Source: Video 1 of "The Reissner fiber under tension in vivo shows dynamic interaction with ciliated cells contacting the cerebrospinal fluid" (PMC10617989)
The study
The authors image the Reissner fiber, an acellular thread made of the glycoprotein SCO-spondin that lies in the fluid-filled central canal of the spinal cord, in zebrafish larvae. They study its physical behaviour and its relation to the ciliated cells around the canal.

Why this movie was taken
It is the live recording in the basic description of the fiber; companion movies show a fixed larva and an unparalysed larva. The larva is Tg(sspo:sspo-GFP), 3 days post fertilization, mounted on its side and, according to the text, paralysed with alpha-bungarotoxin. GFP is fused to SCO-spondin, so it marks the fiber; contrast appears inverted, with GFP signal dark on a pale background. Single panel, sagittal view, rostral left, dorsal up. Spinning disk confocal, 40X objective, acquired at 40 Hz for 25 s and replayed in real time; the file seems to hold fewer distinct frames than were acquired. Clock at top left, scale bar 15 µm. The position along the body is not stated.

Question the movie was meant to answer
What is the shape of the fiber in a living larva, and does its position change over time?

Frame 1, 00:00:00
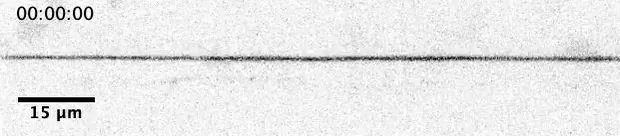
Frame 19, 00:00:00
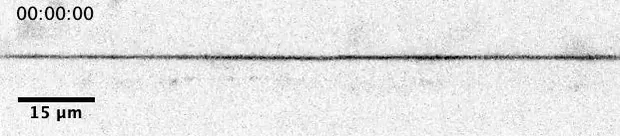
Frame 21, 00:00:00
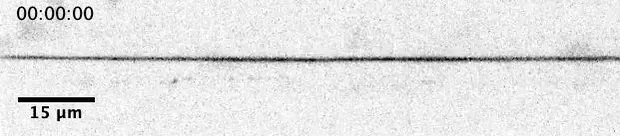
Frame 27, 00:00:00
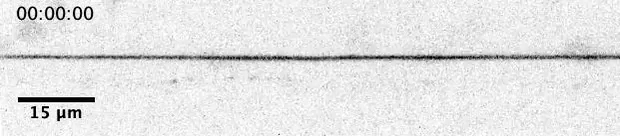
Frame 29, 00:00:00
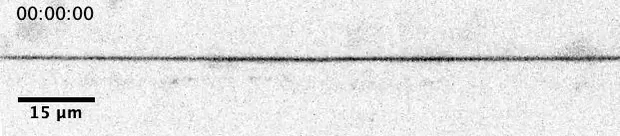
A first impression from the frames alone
The Reissner fiber moves continually within the canal of a paralysed larva without a steady heartbeat rhythm. Seen: the fiber shifts dorsoventrally by about 0.1 to 0.3 µm, turning around about four times a second, while the ventral spots stay level. No steady rhythm at the expected heart rate stands out. Inference: something other than muscle keeps forcing the fiber, probably cilia, local flow or thermal agitation, with tension or stiffness bringing it back. The turn rate may be set by sampling: distinct images seem about 0.07 s apart, so ciliary beats in the range known from other work would be undersampled and could appear as slower irregular motion.

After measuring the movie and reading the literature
Spinal canal fiber jitters without a heartbeat rhythm
In one paralysed zebrafish larva the thread inside the spinal canal jitters up and down by about a tenth of a micrometre while nearby tissue stays still, with no detectable steady heartbeat rhythm; the source paper already reports the motion and already suggests beating cilia as a possible influence.

The cause of this motion is untested: no movie has immotile cilia, a heart recording or a frame rate fast enough for ciliary beats. The motion itself is real.

The Reissner fiber is a thread along the fluid-filled canal of the spinal cord. The first reader saw it shift up and down in a paralysed larva, without a heart rhythm, while nearby spots stayed level. Tracking gives a whole-fiber SD of 112 nm, about 72 nm of it fast. Tracking noise is 2.6 nm and a fixed larva gives 5.5 nm in the fast band. Fast motion is present in 2 of 2 live movies measured and 0 of 1 fixed. In Video 1, when the fiber moves 174 nm the ventral spots move 0.5 +/- 3.6 nm; an injected shift of 163 nm is recovered as 162 nm. The spots do share about 12% of the slow component.

Two details need correction. Simple turning points occur 9.4 times a second, as in noise or the fixed larva; only larger reversals, about four per second above 100 nm, are informative. And the 0.07 s spacing is what the decoder's frame skipping produces.

No steady rhythm appears in Video 1, the one movie tested. A constant 2.5 Hz oscillation above about 25 nm should have been seen. This limits a steady heart contribution without excluding an irregular one.

What drives the jitter? In 2 of 2 live movies fast motion is coherent only locally: correlation falls from 0.97 at 4 µm to 0.26 at 118 µm in Video 1, and to 0.03 beyond 140 µm in Video 10. Many local drives fit better than one common one, and beating cilia are the obvious candidates. Against this, a taut thread in viscous fluid shows limited coherence under any local noise, the near-linear growth of difference variance also suits thermal kicks, no ciliary alias line was found, and only 11 of 24 cilia in the paper depended on fiber position. Thermal motion would need a tension near 30-40 pN by my estimate; the paper's modulus and radius suggest nN at several per cent strain, so I rank it second. Aliasing can add apparent slow motion at 15 Hz, but the paper's 40 Hz trace, 1 s of one larva, resolves most swings.

The source paper (PMC10617989, Fig 1E-G, Results, Discussion) already reports the displacement, the fixed control, the translation and rotation, the ciliary suggestion and the sampling limit. What is left is the spot reference, the limit on a heart line, and the local coherence, the last in two larvae only.

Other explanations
Thermal agitation: about 18% as main driver. For: variance of position differences rises nearly linearly with separation (31 nm at 12 µm, 97 nm at 78 µm), as for a randomly kicked string; finite coherence also fits; fixation could abolish it. Against: the amplitude needs a tension near 30-40 pN by my estimate, while the paper's modulus of about 10^6 Pa and radius of about 100 nm give nN at several per cent strain. Order of magnitude only; strain was not measured here. 
Heartbeat: about 7%. For: larval hearts beat near 2-3 Hz (established knowledge). Against: no line above about 25 nm, no fast spot motion, decorrelation along the fiber. An irregular pulse is not excluded. 
Whole-body or stage motion: under 3% for the fast part; about 12% of the slow part. 
Muscle: about 2%; paralysed according to the Methods. 
Tracking noise: excluded. 
Slow flow or tension changes: about 5% for the fast part; possible for the slow drift, 0.91-0.99 correlated across the field.

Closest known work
PMC10617989 (opened): the source and nearest paper. Same: motion, fixed control, ciliary suggestion, sampling caveat. Left as new: spot reference, limit on a heart line, coherence length. 
PMC6989091 (opened, passages): 30 hpf central canal flow made by motile cilia, some beating up to 45 Hz and others irregularly near 13 Hz, increased by muscle contraction; fluid, not fiber. 
PMC6089837 (opened, passages): fiber needs motile cilia to form; cilia normal without it; no fiber jitter in the passages read. 
PMC4915066 (search result only): CSF movement between larval ventricles. 
Troutwine et al. 2020, cited by the source for slow rostrocaudal fiber movement, was not found by search and not opened.

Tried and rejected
Raw turning-point rate as evidence of rhythm (same in fixed larva). Spectral lines in fiber modes (none over threshold). Pulse in tissue intensity: right blob has a sub-threshold peak near 1.4 Hz (5.2 against 8.2); spots have one above threshold at 7.16 Hz (10.0), near the Nyquist limit, cause untraced, not used. Travelling wave: correlation peaks at zero lag, no clear asymmetry. Video 10 'grey cells left' as static reference gave 133 nm, probably because moving cilia cross it; two-dot and dorsal references gave 11-13 nm. First Video 10 columns (included cilia) replaced by clean ones.

